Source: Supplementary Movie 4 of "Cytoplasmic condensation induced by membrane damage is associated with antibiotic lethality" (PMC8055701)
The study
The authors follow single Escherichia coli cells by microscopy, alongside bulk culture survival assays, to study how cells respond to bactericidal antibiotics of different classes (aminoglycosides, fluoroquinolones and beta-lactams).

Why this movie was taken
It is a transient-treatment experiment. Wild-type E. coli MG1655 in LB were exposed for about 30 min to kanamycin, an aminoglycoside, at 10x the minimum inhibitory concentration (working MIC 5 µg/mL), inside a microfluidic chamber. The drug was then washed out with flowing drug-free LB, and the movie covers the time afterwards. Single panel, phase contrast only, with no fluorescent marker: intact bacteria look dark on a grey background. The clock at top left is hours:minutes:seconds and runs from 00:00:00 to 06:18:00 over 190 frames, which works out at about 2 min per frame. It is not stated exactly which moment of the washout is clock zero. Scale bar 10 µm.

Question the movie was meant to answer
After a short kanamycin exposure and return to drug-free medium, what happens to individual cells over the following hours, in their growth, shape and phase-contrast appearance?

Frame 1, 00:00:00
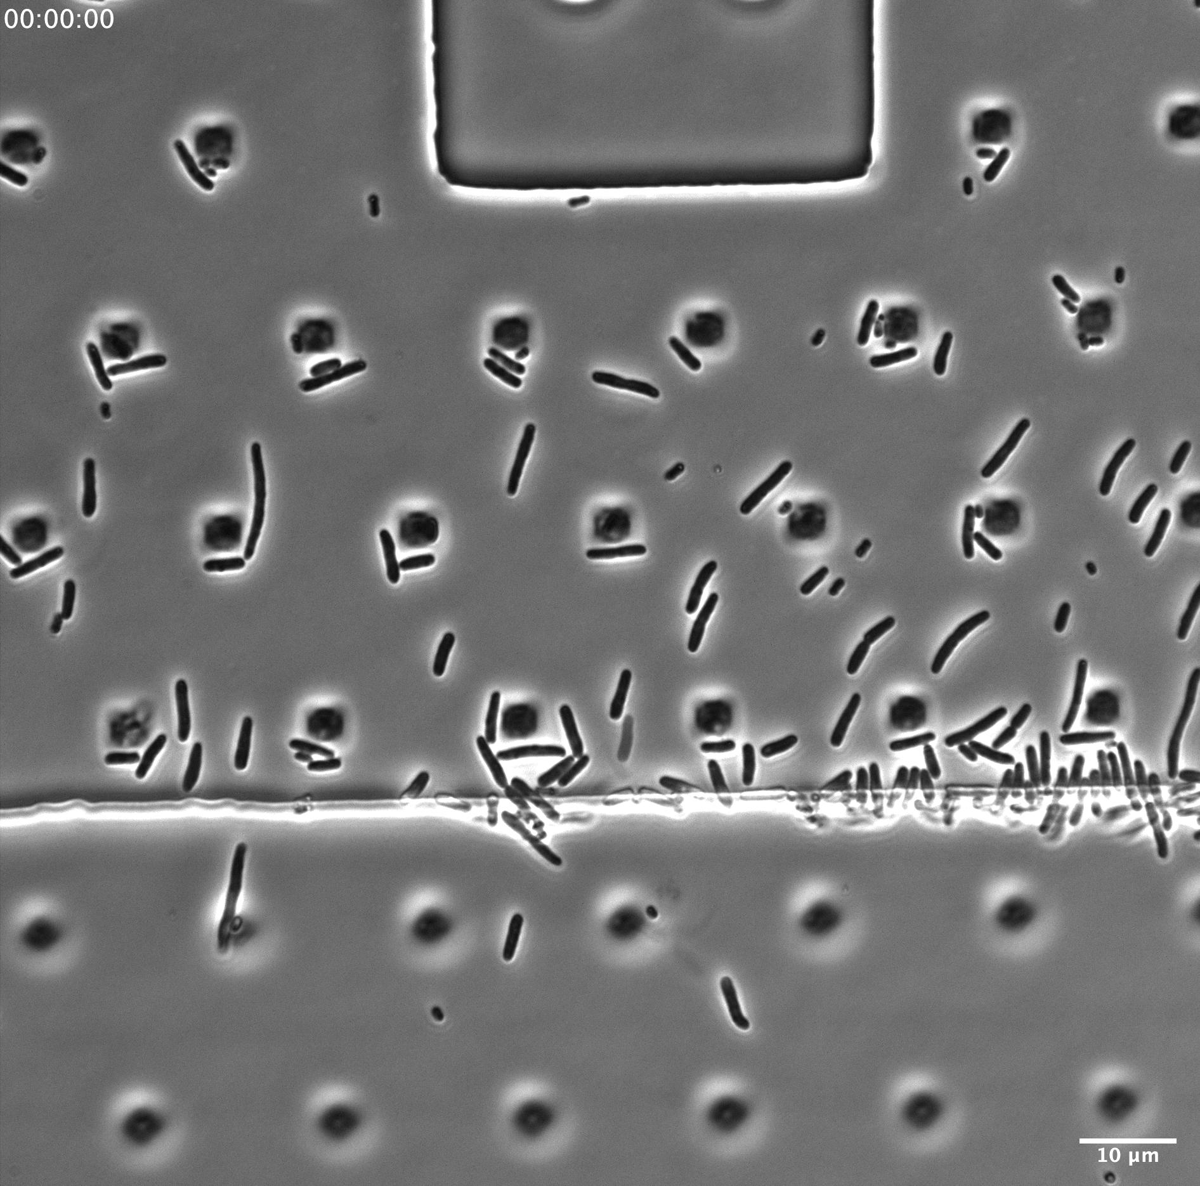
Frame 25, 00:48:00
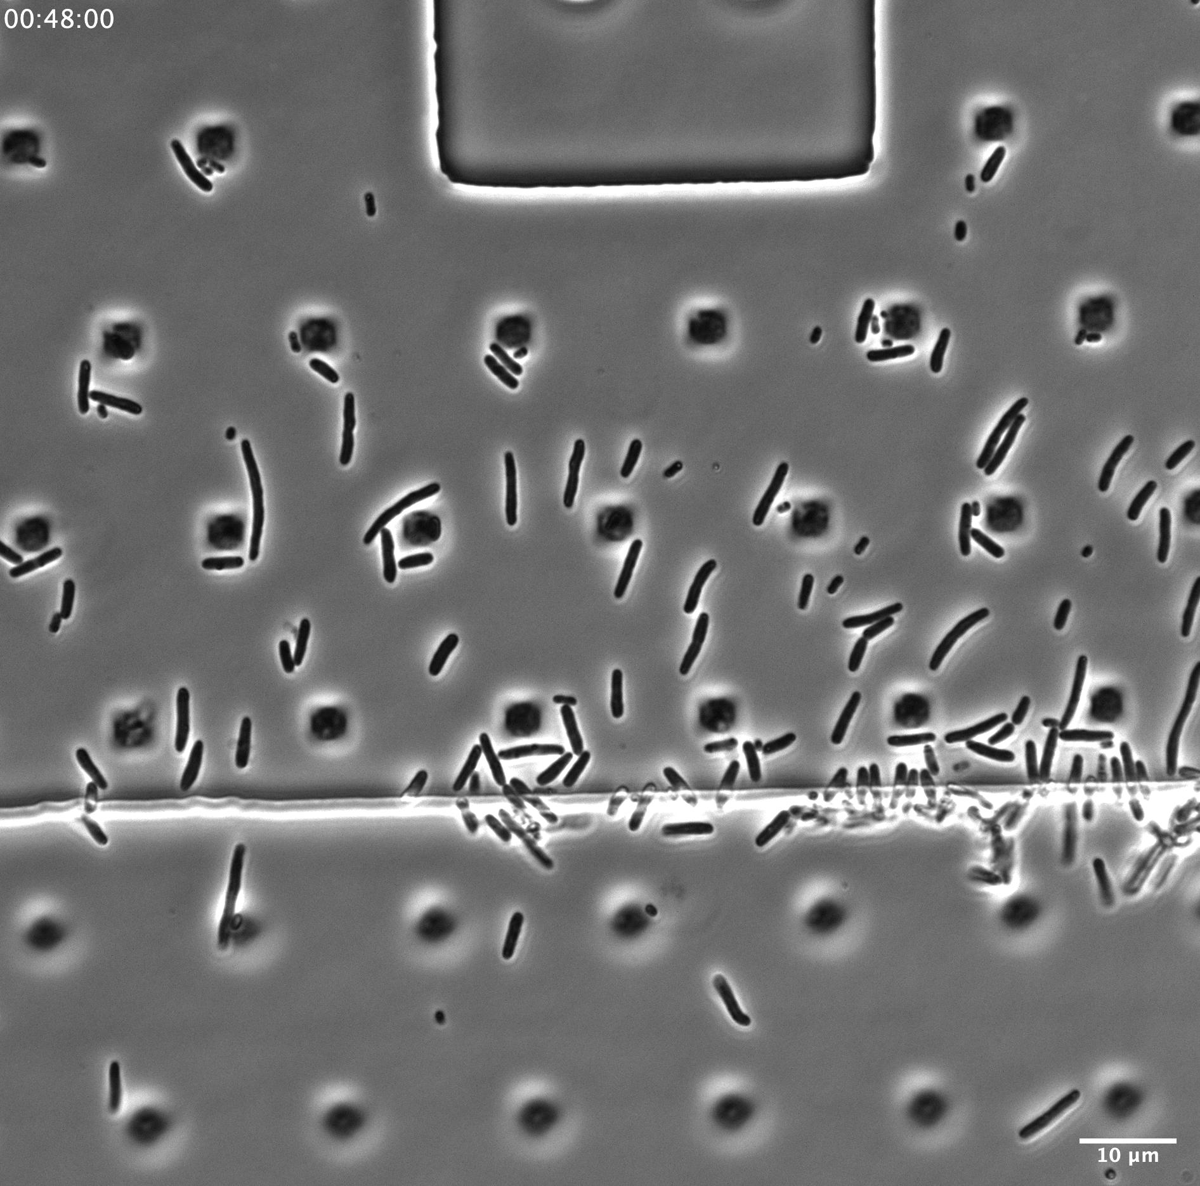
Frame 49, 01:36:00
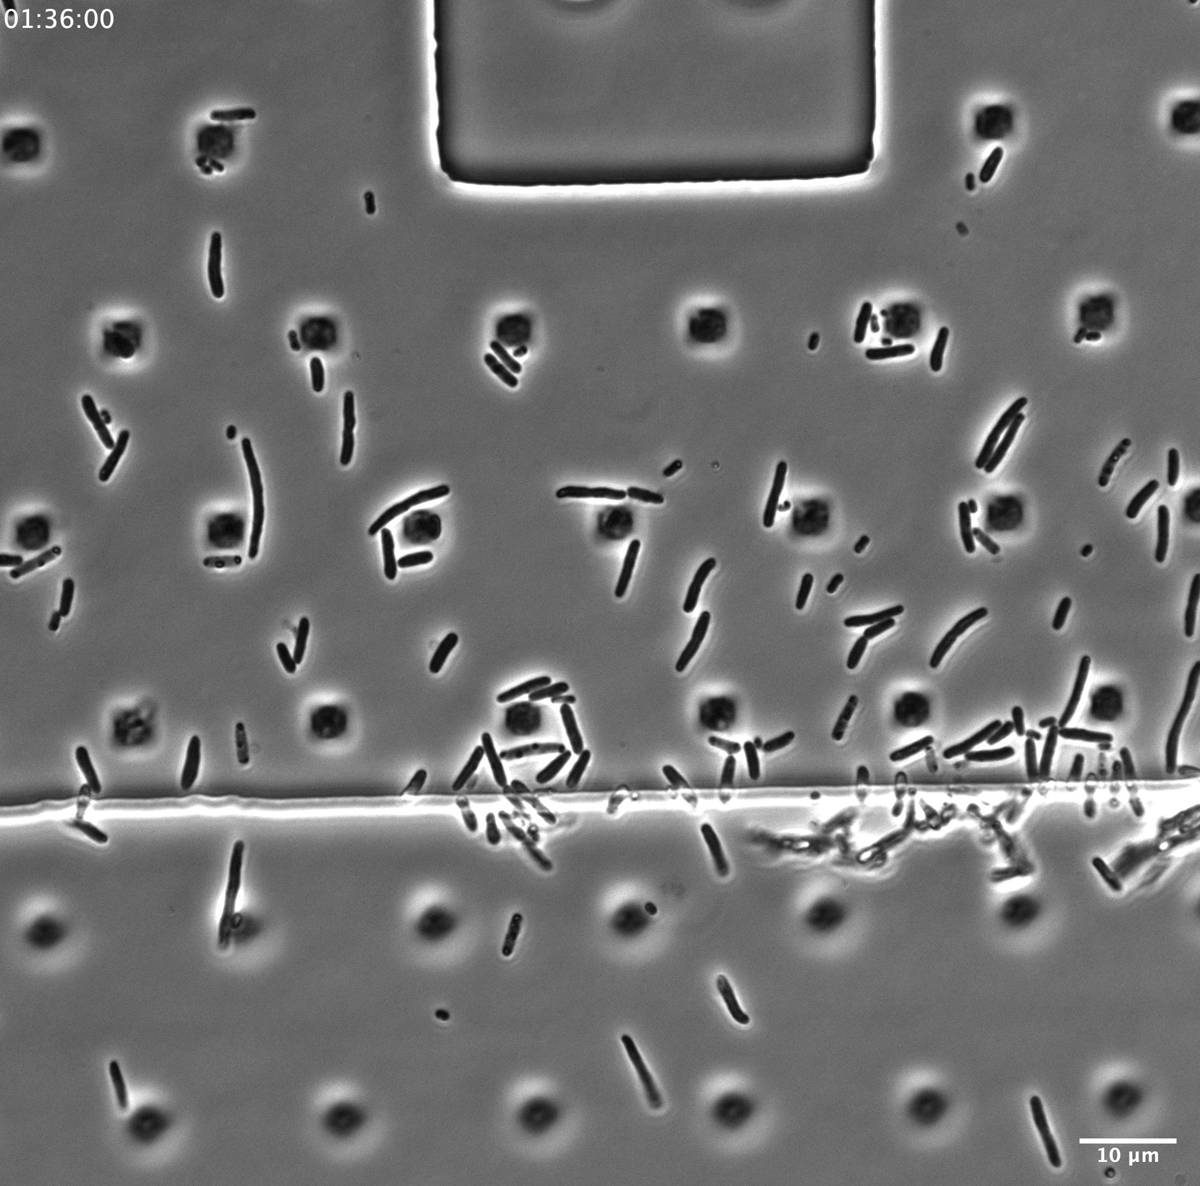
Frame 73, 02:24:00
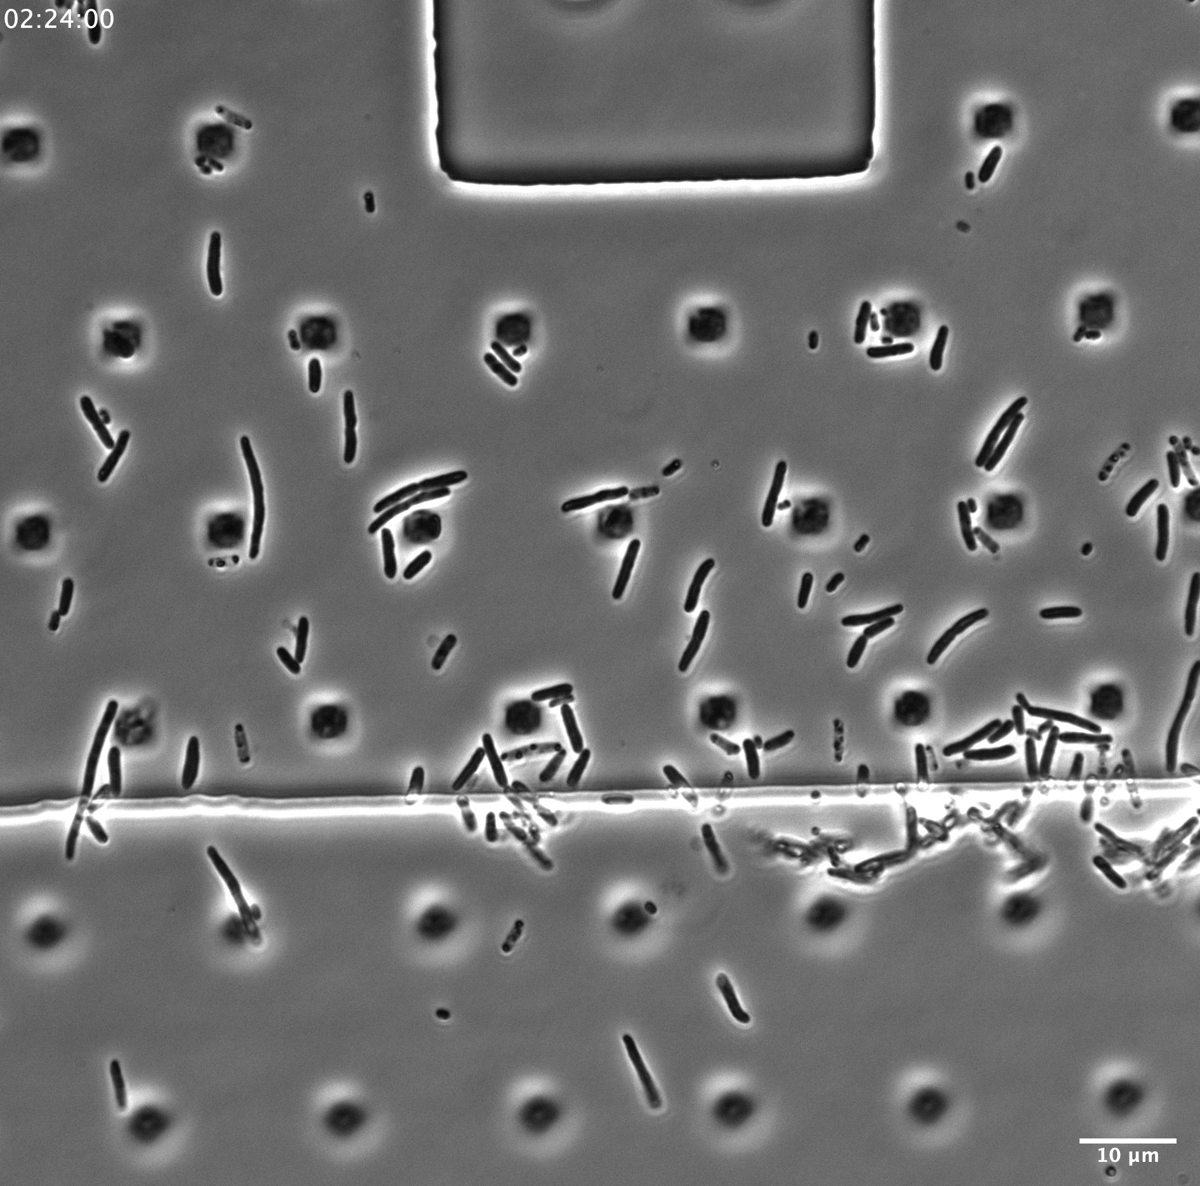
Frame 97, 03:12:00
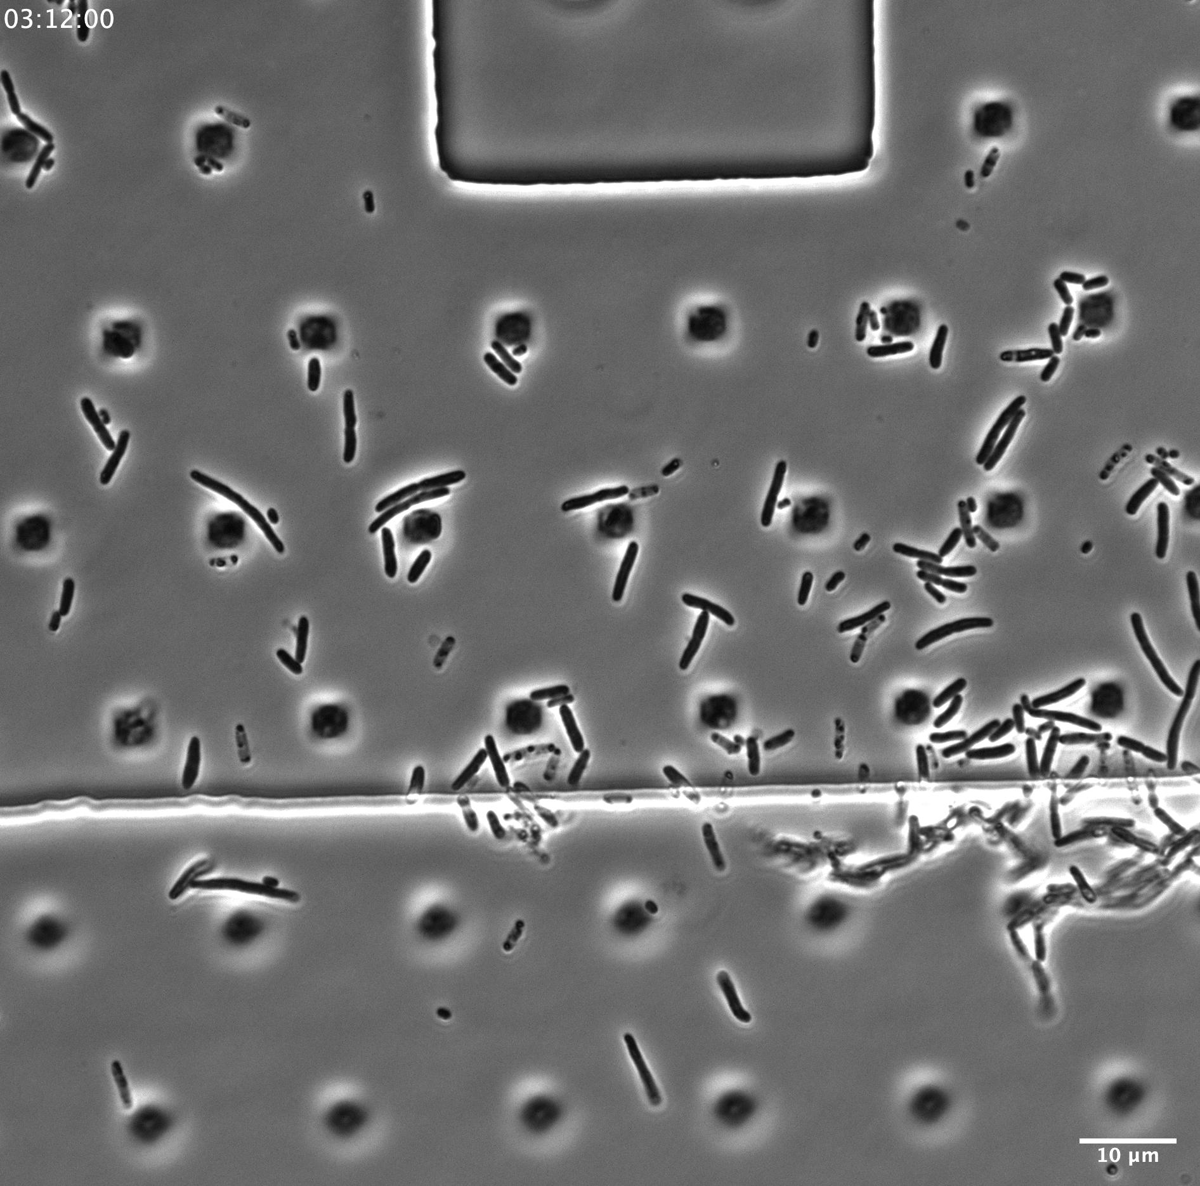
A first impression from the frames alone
The one trackable original survivor accelerates continuously out of arrest instead of switching growth on. Its noted lengths are 3.3 µm at 00:00, 3.8 µm at 01:36, 4.6 µm at 02:24 and 5.9 µm at 02:48. The elongation rates between these points are about 0.0015, 0.004 and 0.010 per min, so the specific rate rises about 2.6-fold from one interval to the next, ending at a doubling time near 67 min. A cell that simply waited and then resumed growth would show a flat line followed by a fixed slope. The curve instead suggests positive feedback: growth dilutes retained drug or mistranslated protein and makes new ribosomes, which speeds growth further. Such feedback would also explain why neighbours on the other side of a threshold never move. This is one cell with four length points, and the first interval could hide a flat period.

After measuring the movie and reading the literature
A kanamycin survivor regains growth speed gradually
After kanamycin was washed out, one bacterium crept along for about an hour and a half and then sped up over the next hour and a half, instead of switching once to a fixed growth speed.

The cause of this recovery cannot be tested here: there is one measurable cell, no second kanamycin-washout movie, and no drug or ribosome reporter. What can be tested is the shape of the growth curve.

Kanamycin blocks ribosomes, so a survivor must regain the ability to make protein before it grows. The first reader thought one survivor did so by steady acceleration, judging from four lengths. Frame-by-frame measurement confirms acceleration in that cell (1 of 1).

It is the same object in all of frames 1-87 and lengthens from 3.14 to 5.77 µm. For about 90 minutes it creeps at roughly 0.0015 per minute; its specific rate then climbs through 0.0023, 0.0038 and 0.0069 to 0.0094 per minute. A flat wait followed by one slope fits badly. Two slopes fitted to the first 75 frames predict a final 4.97 µm; a smoothly rising rate predicts 5.72. Area, which is noisier, fits three slopes marginally better than a smooth curve, so a few small steps remain possible. A rod that is probably this cell, seen after it was carried off, divides and reaches about 0.015 and then 0.020 per minute, against about 0.03 for dividing cells in the field.

Two details differ from the first reading. The cell crept rather than stopped, and three other tracked objects crept similarly early on without accelerating, so neighbours do not simply "never move". And growth dilution alone is a weak engine: the rate rose about sixfold while length rose about 1.4-fold, demanding a response of about sixth power. Adding drug loss allows a gentler response but fits no better, and a purely time-driven sigmoid fits best with no feedback. Positive feedback is therefore inference. A chamber-wide change is less likely but open, since clock zero is unknown and silent neighbours may be dead.

Other movies do not decide it: cells slow under continuous kanamycin and after ciprofloxacin washout, and the glutathione movie has too few early windows.

The source paper reports that non-condensed cells recover, but Fig. 3f,g starts its traces when cells already grow fast. Gradual recovery through efflux, binding and ribosome feedback is a published account of the post-antibiotic effect, with kanamycin named; related ideas exist for ampicillin persisters. What remains new is one cell's rate curve. Its fitted exponential part, 0.037 per minute, lies near full growth speed, as if a small intact fraction regrew inside an inert cell, but that value is unstable when only 60 frames are used.

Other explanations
1. Dilution by growth alone (part of the reader's mechanism), about 0.05. The rate rises about 6-fold between 83 and 155 min while length rises about 1.4-fold. With a 0.031/min ceiling, inverse responses of order 1 and 2 fit badly (rmse 5.1%, 4.2%); steepness near 6 fits at 0.7%, as well as the loss models, so steep dilution is not excluded by fit, only less plausible.
2. Chamber-wide change (late washout, temperature, flow), about 0.15. For: clock zero relative to washout is unknown. Against: the other clean tracks do not accelerate, and already dividing groups arrive at about 3:04; but non-accelerating neighbours may simply be dead, and the arrivals' origin is out of view.
3. Wait-then-switch to one fixed rate, about 0.03; fails fit and hold-out. Several successive small steps remain possible.
4. General lag exit or damage repair without specific drug feedback, about 0.15; not separable.
5. Artefact (swap, focus, tilt, threshold), below 0.03: area and different thresholds agree on the late rise, and isolated non-growers stay near zero under length tracking.

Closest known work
PMC5658699 (opened by passages), nearest: E. coli recovering from transient streptomycin in microfluidics; delay modelled by efflux, drug-ribosome binding and degradation, and ribosome synthesis with positive feedback setting growth rate; kanamycin named in that motif. Same: the mechanism proposed here. Differs: population fluorescence readout. What is left as new: one kanamycin cell's elongation-rate curve.
PMC10090945 (opened by passages): ampicillin persisters resuscitate with exponential kinetics; efflux matters; a positive-feedback loop is discussed. Differs: beta-lactam, kinetics of resuscitation timing.
PMC8055701 (source, opened): recovery and mean rates only.
PMC9173744 (abstract only): fast growth reduces antibiotic accumulation.

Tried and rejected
Single exponential, linear, bilinear, flat-then-slope, two-slope and quadratic fits; low-order dilution-only models. Cell swap. Second survivors: track 29 creeps from 20 to 26 px over 340 min without accelerating; track 164 looks as if it grows at frames 72-86 but tilts out from the step, visible length later falling; track 134 lies in the step halo and stops. The rod appearing at frame 90 as the continuation: possible, but one frame late and no clear growth to frame 99.

